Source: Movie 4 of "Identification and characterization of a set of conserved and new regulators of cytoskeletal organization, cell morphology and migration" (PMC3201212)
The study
The authors took genes from a genome-wide RNAi cell-shape screen in Drosophila S2R+ cells, identified 26 human counterparts, and used pools of four siRNAs to knock down each one in human cells. They then examined cell shape, the cytoskeleton and migration.

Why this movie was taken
It is one of a set of scratch-wound movies, one per siRNA pool, with a separate non-targeting control movie. Here PC3 cells (human prostate carcinoma, which normally grow as single cells without strong cell-cell adhesions) were transfected with siRNAs against FMNL3, a formin-like protein of the Diaphanous-related formin family. After 72 h the monolayer in a 96-well plate was scratched with a micropipette tip and washed. Imaging is phase contrast with a 10× objective, with no fluorescent marker. It is a single panel: the cell-free wound runs vertically between cell sheets at left and right. Images were taken every 30 min for 16 h. No clock or scale bar is visible in the frames.

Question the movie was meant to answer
How do FMNL3 siRNA-treated cells bordering the wound behave over time, and what happens to the gap?

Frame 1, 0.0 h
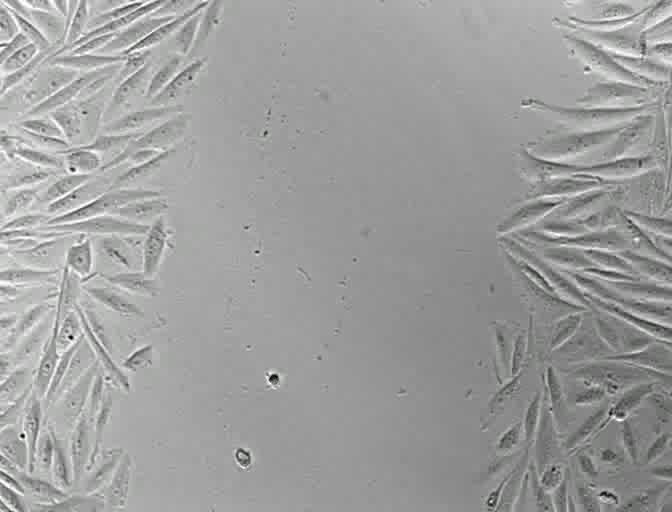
PC3 prostate carcinoma cells border a fresh wound on both sides. They normally grow with weak cell-cell adhesions, so closure should depend mostly on individual cells crawling rather than on a cohesive sheet being pulled across. In migrating cells generally, losing neighbours on one side relieves contact inhibition. The free side then polarises: actin polymerisation pushes out a lamellipodium, new integrin adhesions grip the substrate, and myosin contraction brings the cell body and tail forward.

FMNL3 belongs to the formins, which nucleate or elongate unbranched actin filaments. Other work places it at the lamellipodium tip, where it helps drive protrusion, and links it to filopodia [PMC5364437]. The siRNA pool should have lowered its level over 72 h, though nothing here reports how far. The movie asks whether such cells can still polarise, advance and retract their tails.

At the start the gap is essentially cell-free, with only a couple of small round bodies, probably dislodged or dying cells. Most border cells are strikingly spindle-shaped and packed side by side. Many already point their tips into the gap, while others, especially in the lower part of both margins, lie more nearly along it. Few show an obvious broad lamellipodium. In the separate non-targeting control movie the first frame has spindles too, but mixed with rounder cells, several already holding broad ruffled lamellae at the edge. The uniform elongation here may therefore reflect FMNL3 loss, although crowding or the scratch could also align cells and each condition is a single field.

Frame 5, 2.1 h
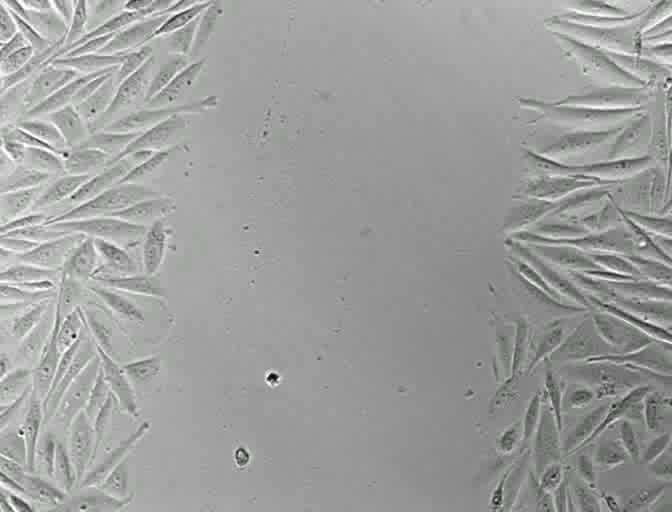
The border cells have begun to protrude, but their bodies have barely moved, so the gap is almost as wide as before. On the left margin one spindle cell pushes a narrow, blunt-tipped process into the open space by 1.5 h and holds it at 2.1 h, and another lower down extends a long process. Nearby, a small compact cell spreads, and a thin, faint curved edge ahead of several cells is probably a flat lamella. These cells can therefore still drive protrusion and adhesion after FMNL3 siRNA, perhaps through residual FMNL3, other formins or Arp2/3-driven actin assembly.

The right margin is nearly stationary: its pointed tips hold position or draw back slightly, and one lower cell shortens its gap-facing end. Protrusion is thus local and uneven, as expected of weakly attached cells acting individually. Two hours may simply be the lag before polarisation, so slow body advance cannot yet be attributed to FMNL3 loss.

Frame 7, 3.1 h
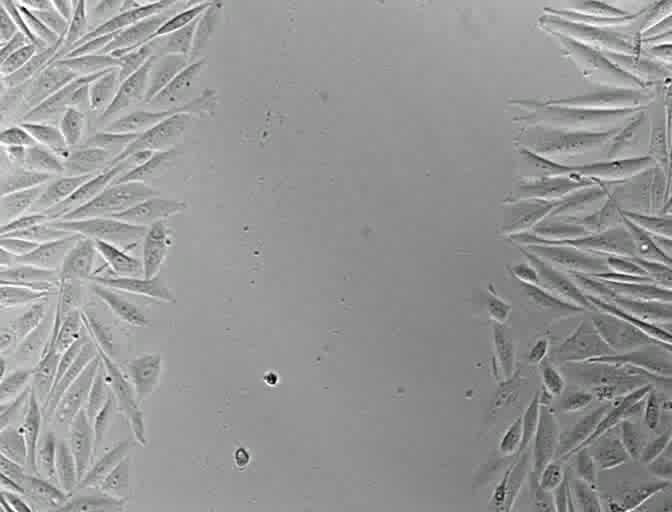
The border cells now protrude on both margins, but few bodies follow, so the gap stays almost as wide. On the left, the blunt process noted earlier stops lengthening and fans out at its tip, probably as branched actin spreads a small lamella on new adhesions. Two spindle cells below it push their tips slightly farther, while another withdraws its long process and the faint curved lamella is no longer evident. On the right, one upper pair of tips extends modestly, so that margin is no longer nearly stationary.

The lower right margin is more dynamic: several slender cells shorten into compact bodies. One appears to draw its body toward a thin process at the wound edge, suggesting that myosin contraction and tail release can still work there. Others contract without clear advance, which could be failed adhesion, stress or preparation for division. Individual cells can therefore reshape quickly, but their movements are not yet coordinated into closure; without the control, this cannot be assigned to FMNL3 loss.

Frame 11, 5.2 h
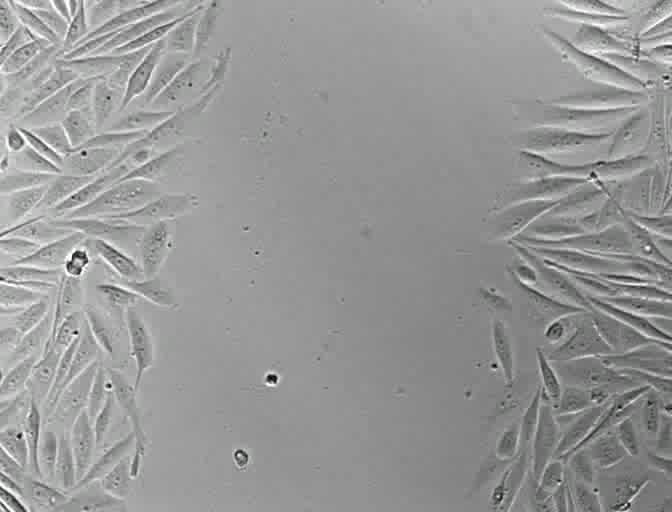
Border cells keep remodelling, but much of their motility runs along the wound, so the gap stays almost as wide. On the left, the cell with the fanned tip extends it obliquely, and a neighbour below widens its front into a flat lamella. Lower down, a broad cell narrows into a spindle and shifts along the margin, trailing a thin tail, while a long spindle slides the opposite way. On the right, one mid-margin cell advances a spread front, but an upper tip withdraws. Polarity may be following contact with neighbouring cells rather than the open space.

One of the compact cells on the lower right re-elongates, so its shortening was reversible, not a sign of death.

Behind the left margin, a flat cell rounds up between 4.1 and 4.6 h, showing a bar-like metaphase plate, and is two-lobed by 5.2 h, consistent with cytokinesis. Mitotic rounding and furrowing therefore still work in this cell, although its residual FMNL3 is unknown.

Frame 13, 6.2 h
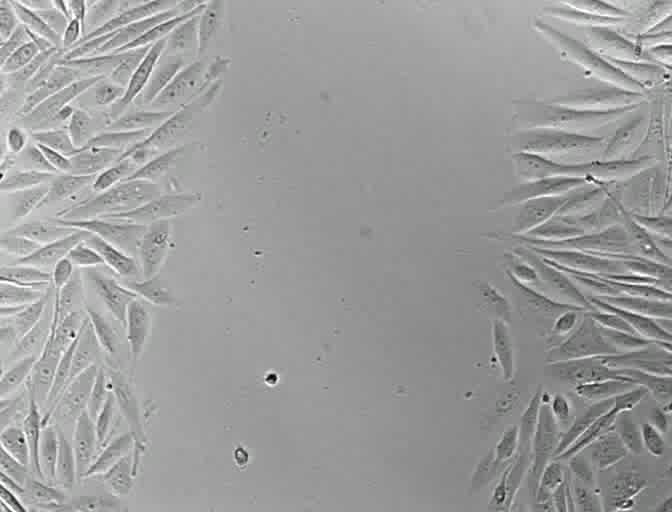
The division behind the left margin has now finished. The two-lobed cell separates into two compact daughters by 5.7 h, and by 6.2 h one is flattening into a small spindle while the other tapers into a teardrop. This supports the earlier reading of cytokinesis and shows that the daughters can rebuild adhesions and start spreading within about an hour.

At the wound edge, contraction and protrusion still largely cancel out, so the gap hardly narrows. On the left, the oblique fanned tip shortens and broadens, and a spindle lower down draws in most of its tail without its body entering the gap. On the right, one mid-margin cell sends a thin process forward. Below it, a slender spindle collapses into a compact body, probably by losing adhesion under myosin tension, while another compact cell rounds further and then partly relaxes.

Contraction and detachment alone do not mark these cells out: in the control movie compact border cells are common too, but several keep a ruffled lamella facing the gap and the wound has lost about a fifth of its area by now, against about 4% here. What looks deficient after FMNL3 siRNA is productive protrusion. It could be too slow, too weak or too short-lived; in melanoma cells, FMNL knockdown slowed lamellipodia without changing their persistence or the direction of migration [PMC5364437].

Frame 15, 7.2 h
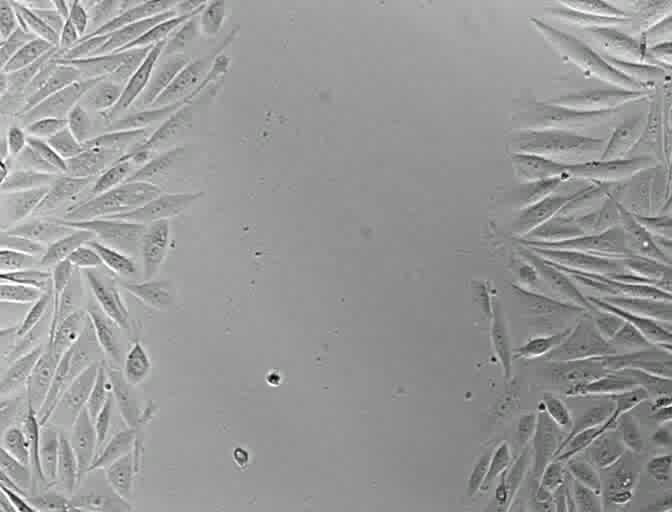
Individual cells can move their bodies quickly, but their direction varies, so the gap stays almost as wide. Behind the lower right margin, a compact cell rounds further and shifts toward the wound by 6.7 h, trailing a faint tail, then re-spreads as a two-tipped spindle by 7.2 h. Contraction, partial detachment and renewed adhesion probably drive this hop. On the left margin, a spindle also contracts into a compact body, but it travels along the wound, drawing in a long tail. The slender cell at the right edge likewise lengthens parallel to the wound.

Protrusions into open space are thin, and bodies do not follow them. An upper-left cell pushes out a new pointed process obliquely. At the mid-right margin the thin process seen at 6.2 h reaches a little farther by 6.7 h, then spreads at its end into a faint, ruffled fan by 7.2 h, probably as branched actin builds a small lamella on new adhesions. These cells can thus convert a spike into a flat front and hold it for at least half an hour after FMNL3 siRNA; what does not yet happen is the pull that would bring the body after it.

Behind the left margin, the teardrop daughter elongates, continuing its post-mitotic spreading.

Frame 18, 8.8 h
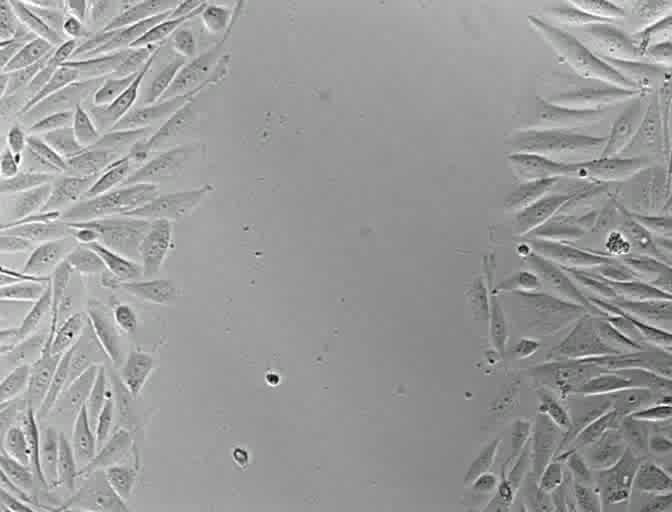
The wound-edge cells still spread and contract in turn without a matching advance, so the gap stays almost as wide. On the left margin, the compact cell that had travelled along the wound flattens again by 8.3 h, probably as new adhesions resist myosin tension. The long spindle just behind it does the reverse: between 8.3 and 8.8 h it collapses into a compact body near its wound-side end. Such rapid shortening suggests sudden loss of adhesion, although mitotic rounding is possible. A pointed process above them gains only a little ground.

On the right, the thin ruffled fan at mid-margin persists to 7.7 h, then is gone by 8.3 h. A small, dark rounded body with a short pointed remnant lies at its base and stays round at 8.8 h, either the owner of the fan after abrupt contraction or a shrinking, dying cell. Lower down, the cell that hopped toward the wound elongates further by 7.7 h, then contracts by 8.3 h and stays compact, so its spreading was not sustained.

Within the right sheet, a rough, bleb-covered body appears by 8.3 h and persists. It is probably an apoptotic cell, though a floating dying cell could have settled there. Such deaths cannot be assigned to FMNL3 loss.

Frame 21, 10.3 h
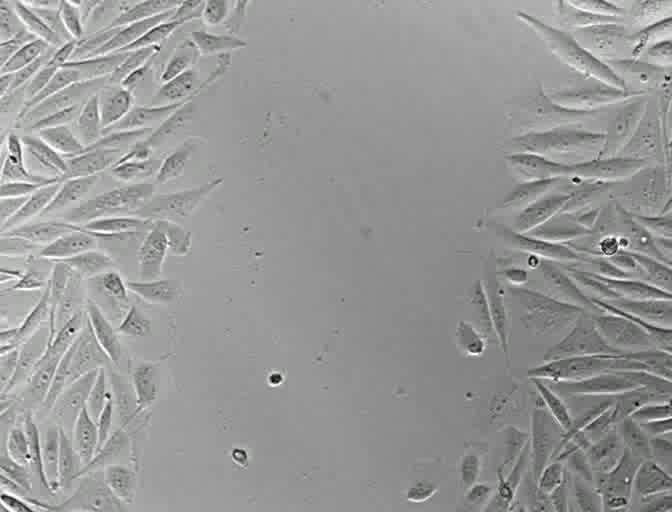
Single cells are now breaking from the margin into open space, yet the sheets barely follow, so the gap remains wide. On the lower right, the compact cell that hopped earlier does not stay put: it appears to slip past the slender edge cells, spreads a thin lamella by 9.3 h, rounds by 9.8 h, then fans out again by 10.3 h. It has advanced about a body length, probably through alternating adhesion and contraction. A second isolated cell with a faint skirt appears farther into the gap only at 10.3 h; it may have crawled in from outside the field or resettled.

On the left, the collapsed long spindle re-spreads as a small triangle from 9.3 h, making mitosis unlikely. An upper cell elongates into a gap-facing spindle, and a small fan-shaped lamella opens mid-margin by 9.8 h. Individual cells can thus polarise and move forward after FMNL3 siRNA; coordinated advance is still lacking, although PC3 cells' weak adhesions could contribute.

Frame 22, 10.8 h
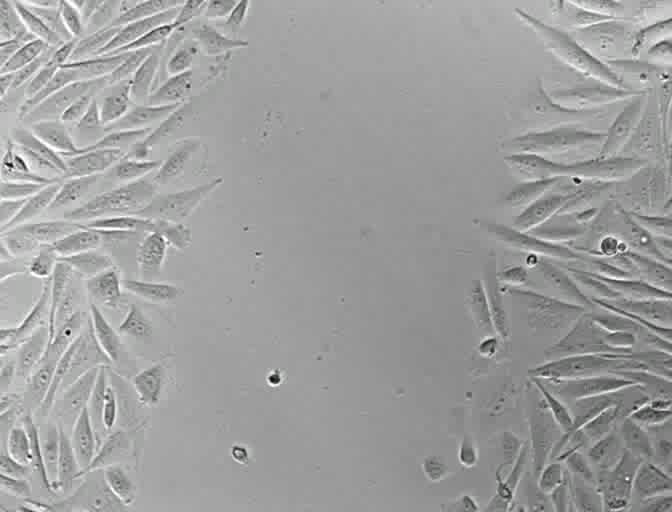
Forward steps by the pioneer cells remain reversible, and the gap has lost only about a tenth of its starting area. On the lower right, the cell that fanned out at 10.3 h loses its lamella and contracts into a compact body nearer the slender edge cells, giving back some of its advance. Its front adhesions probably failed under myosin tension. The isolated cell deeper in the gap flattens but shifts toward the right sheet, so it is alive and adherent, not debris. An elongated cell beside it condenses into a teardrop with a faint extension pointing along the wound.

On the left margin, the mid-margin fan narrows into a blunt spindle with little gain, while a lower cell broadens into a triangle. Behind them, a flat cell gathers into a compact body with a long curved tail, and a dark, contracted neighbour re-spreads.

Adhesion and contraction still cycle within half an hour, and some fronts collapse between frames. Front collapse by itself is not evidence of FMNL3 loss, because lamellae form and collapse in migrating cells generally; the slow net gain is the more telling feature.

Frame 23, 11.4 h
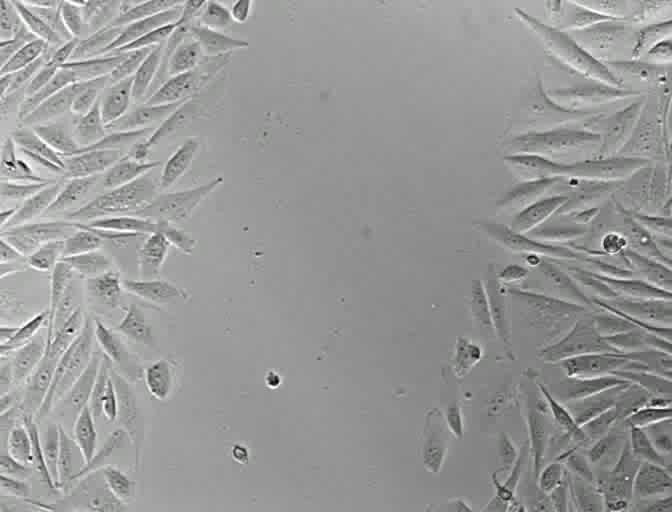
The pioneer cells have re-entered a spreading phase, but much of their polarity runs along the wound, and the gap is now only about an eighth smaller than at the start. On the lower right, the cell that had contracted at 10.8 h fans out again on its gap-facing side, with its thick body behind. Its contraction was therefore another reversible cycle, probably renewed actin-driven protrusion gripping the substrate after a failed front.

The teardrop cell below moves about a body length along the wound behind a faint, flat lamella; its earlier extension thus seems to have been a leading edge. The isolated cell beside it also lengthens in that direction, with a broad thin front. Lamella formation clearly persists after FMNL3 siRNA.

At the margins, small gains continue unevenly. A mid-right spindle holds its tip in the gap and fills the thin process out into a broader, blunt front, so adhesion at that tip is lasting. On the lower left, the triangular cell contracts to an oval body, shifting only slightly gapward.

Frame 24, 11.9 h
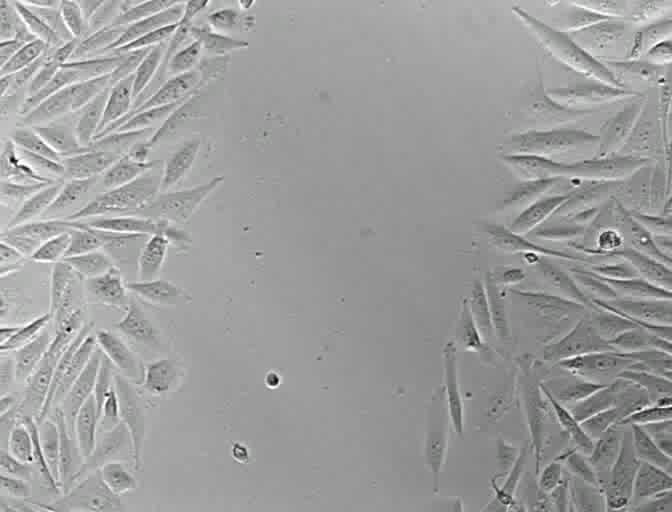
The pioneer cells are stretching along the wound rather than across it, so renewed protrusion adds little closure: about a seventh of the starting gap has been covered in 11.9 h. On the lower right, the cell that had fanned out toward open space loses that fan and becomes a narrow wedge. Its thick body lies behind a pointed front directed along the margin, close beside the slender edge cells. Its polarity has therefore turned, perhaps through contact with those neighbours, although random reorientation is also possible.

The teardrop cell becomes a long spindle: its tip advances and its body thickens into the region occupied by the faint lamella, while its rear barely moves. That front has thus held long enough for cytoplasm to follow, unlike many earlier ones. The isolated cell beside it lengthens in parallel, forming a thin tail.

On the left, a compact edge cell flattens with a broad skirt toward the gap. Spreading and elongation persist after FMNL3 siRNA; direction remains inconsistent.

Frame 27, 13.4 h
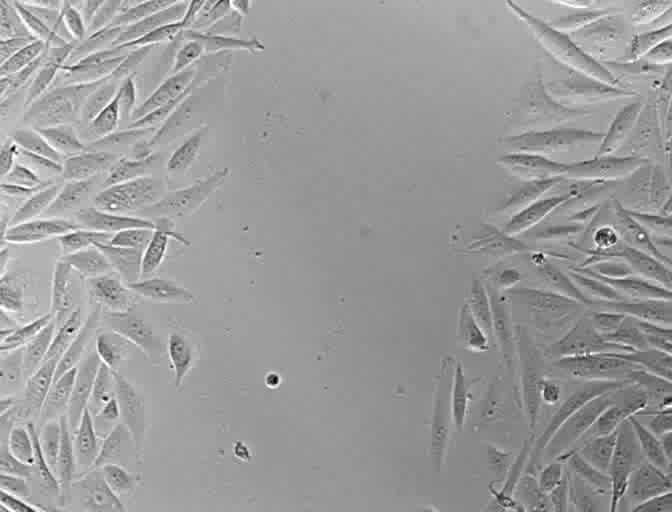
Front and rear activity are becoming better coupled in a few cells, but few gain free ground, and the gap area hardly changes over this interval. On the left, the skirted edge cell contracts and breaks from its neighbours by 12.4 h, then keeps a thin gapward lamella. By 13.4 h it stands alone with a pointed tail, perhaps as myosin tension releases the rear while the front adhesions hold. The cell behind it spreads forward, then pulls back, so it does not follow.

On the lower right, the wedge cell opens a rounded lamella by 12.4 h, then returns to nearly its starting place by 13.4 h. The two spindles beside it slide past each other along the wound; one retracts a long tail only after 12.9 h. Behind them, another spindle collapses into a round body, from detachment or mitotic entry.

The blunt mid-right cell pulls its pointed tip back slightly but opens a faint thin fan ahead of its body by 12.4 h. It broadens the fan by 12.9 h and still holds it at 13.4 h, while its nucleus creeps gapward behind. An upper-left tip lengthens. Protrusion, and in this cell slow body movement, remain possible after FMNL3 siRNA; the yield across both margins is small.

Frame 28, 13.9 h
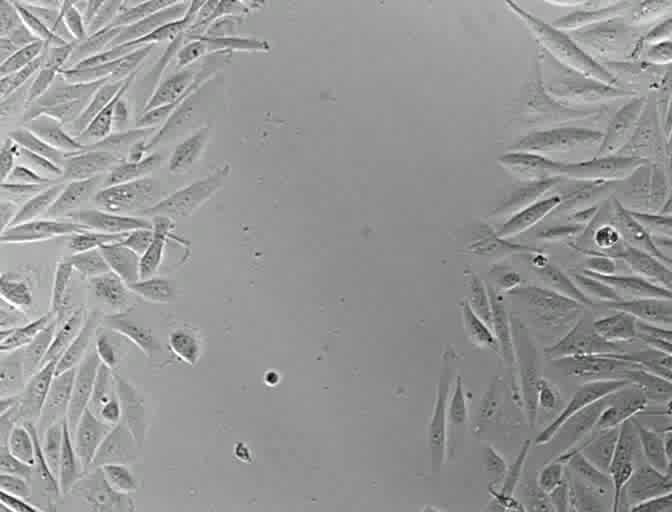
The coupling of front and rear in the lone left-hand cell is only partly sustained. It draws in its pointed tail and gathers into a compact oval with a faint lamella around its upper, gap-facing side, consistent with myosin releasing the rear while the front still grips. The body shifts mostly along the wound, so little ground is gained.

Its neighbours on the margin again offset one another. A spindle above it withdraws its gapward tip to a blunt end, while the cell with a thin process opens a small curved lamella beside it, probably new actin-driven spreading.

On the lower right, the wedge cell elongates along the slender edge cells, and the two spindles continue sliding past each other along the wound. The round body behind them becomes a teardrop, favouring transient detachment over mitotic entry. The mid-right fan survives but narrows slightly.

The gap, about a seventh smaller than at the start, does not change over this half hour: protrusion and retraction persist after FMNL3 siRNA, with little net advance.

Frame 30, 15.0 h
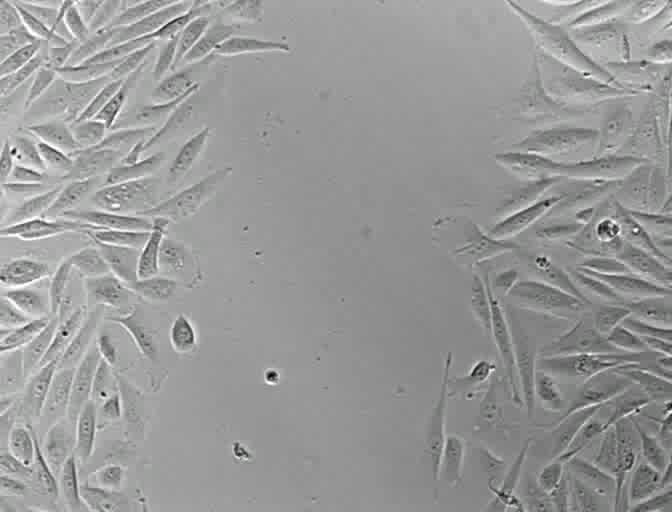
Two border cells now make the clearest gapward moves for several hours, though the sheets behind them stay put. On the right, the mid-margin cell expands its fan steadily into a broad, thin lamella with an uneven rim, probably branched actin pushing while new adhesions hold; its body has yet to follow. On the left, the small curved lamella is lost by 14.5 h, but by 15.0 h a flat cell with a granular body and wide curved front lies beyond the dark spindle. It probably slipped past or beneath that spindle, so the thin process I assigned earlier may have been this cell's. The upper-left tip also advances.

Elsewhere, contraction wins. The lone left cell rounds, then becomes a teardrop with no gain. The lower-right wedge rounds by 14.5 h, then shifts along the wound and extends a thin gapward lamella; the inner spindle retracts its long tip as its body slides along the wound.

Broad lamellae can therefore form and persist after FMNL3 siRNA; the gap narrows only locally.

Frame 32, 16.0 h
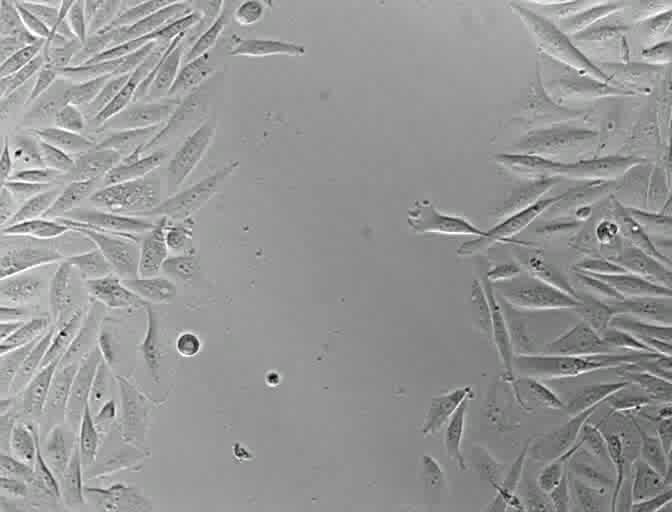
The mid-margin cell on the right now couples protrusion to body movement. Its broad fan narrows by 15.5 h, but the front keeps advancing; by 16.0 h the thick body has followed, behind a ruffled leading edge and trailing a thin tail across a neighbouring spindle. Front adhesions probably held while myosin pulled the body forward. The upper-left spindle also frees its rear from the sheet and moves slightly gapward.

Other gains collapse. The flat left cell loses its curved lamella by 15.5 h and contracts, while the dark spindle beside it broadens. The lone left cell goes from teardrop to a smooth sphere, from mitotic entry or detachment; no chromosome plate settles it. On the lower right, the wedge and neighbouring spindles regroup, mostly along the wound.

After 16 h about 80% of the gap remains: FMNL3 siRNA-treated cells can crawl, but few sustain directed advance. In the non-targeting control movie only about 30% is left at the same time, with many separate cells scattered across the wound. Slow closure is therefore not simply how these PC3 cells behave. It fits reduced motility after FMNL3 knockdown, but one field of each and an siRNA pool without a measured knockdown cannot prove the cause.

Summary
Weakly attached PC3 cells close a wound largely one by one: actin pushes out a front, new adhesions hold it, and myosin draws up the body and tail. After FMNL3 siRNA, spindle-shaped border cells start this cycle but seldom complete it toward the gap. Protrusions appear by 1.5–2.1 h while bodies barely move. From 3.1 to 8.8 h, extension and retraction largely cancel; a mid-right process becomes a thin fan by 7.2 h but is lost by 8.3 h. One cell behind the left margin divides between 4.6 and 5.7 h. From 9.3 h, pioneers on the lower right enter the gap, but until 13.9 h they mostly cycle or slide along the wound. A lone left-hand cell detaches by 12.4 h and is a sphere by 16.0 h. The best advances come late: a mid-right cell fans out from 12.4 h and brings its body forward by 16.0 h, when an upper-left spindle has also separated from its sheet.

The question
Border cells can still protrude, contract and crawl, but they do so individually, often along the wound, and the gap stays open. Its area falls slowly, to about 96% of the start by 6.2 h, 91% by 10.3 h, 86% by 13.4 h and 81% by 16.0 h. The control movie closes far faster, to roughly 30% by 16.0 h. Its wound is slanted and somewhat narrower, yet per length of edge its margins advance about three times as far. Control cells also change position and shape much more between frames, well behind the edge as well as at it. FMNL3-siRNA cells therefore seem less motile overall, not merely misdirected. This fits other work in which FMNL3 contributes to lamellipodium protrusion and migration [PMC5364437]. It is not proof: each condition is one field, knockdown is not shown, and slow closure is not unique to this pool (about 83%, 75%, 62% and 42% of the gap remains with ARC, FNBP3, ZRANB1 and FAM40A siRNAs).

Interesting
1. Is protrusion too weak or too brief? Several cells collapse and re-spread within 30–60 min, but compact cells are common in the control too, where many carry ruffled lamellae. In melanoma cells, FMNL knockdown slowed lamellipodia without changing their persistence or migration direction, and FMNL2/3-null cells often failed to bring their bodies up behind a contacted front and turned away [PMC5364437]. Weak fronts are thus a good guess here. Imaging actin and paxillin every few seconds in control, knockdown and rescued cells would measure protrusion speed and lifetime separately.

2. Lower-right pioneers align and slide along the wound (10.8–13.9 h). Neighbour contact or scratch-altered substrate could guide them, or FMNL3 loss could weaken directional choice. I am moderately sure of the pattern, which involves few cells. Tracking control, single-siRNA and rescued cells in wounds made with a removable barrier would separate these.

3. Some cells appear to pass across or beneath neighbours: one at the left margin by 15.0 h, and the mid-right cell, whose tail crosses a spindle at 16.0 h. PC-3 cells normally repel one another on contact through EphA receptors and RhoA, and this repulsion helps them disperse into free space [PMC4058079]. Reduced repulsion could therefore also slow closure. Confidence is low, because phase contrast cannot resolve depth. Confocal imaging of mixed membrane labels and scored two-cell collisions, with controls, would test it.

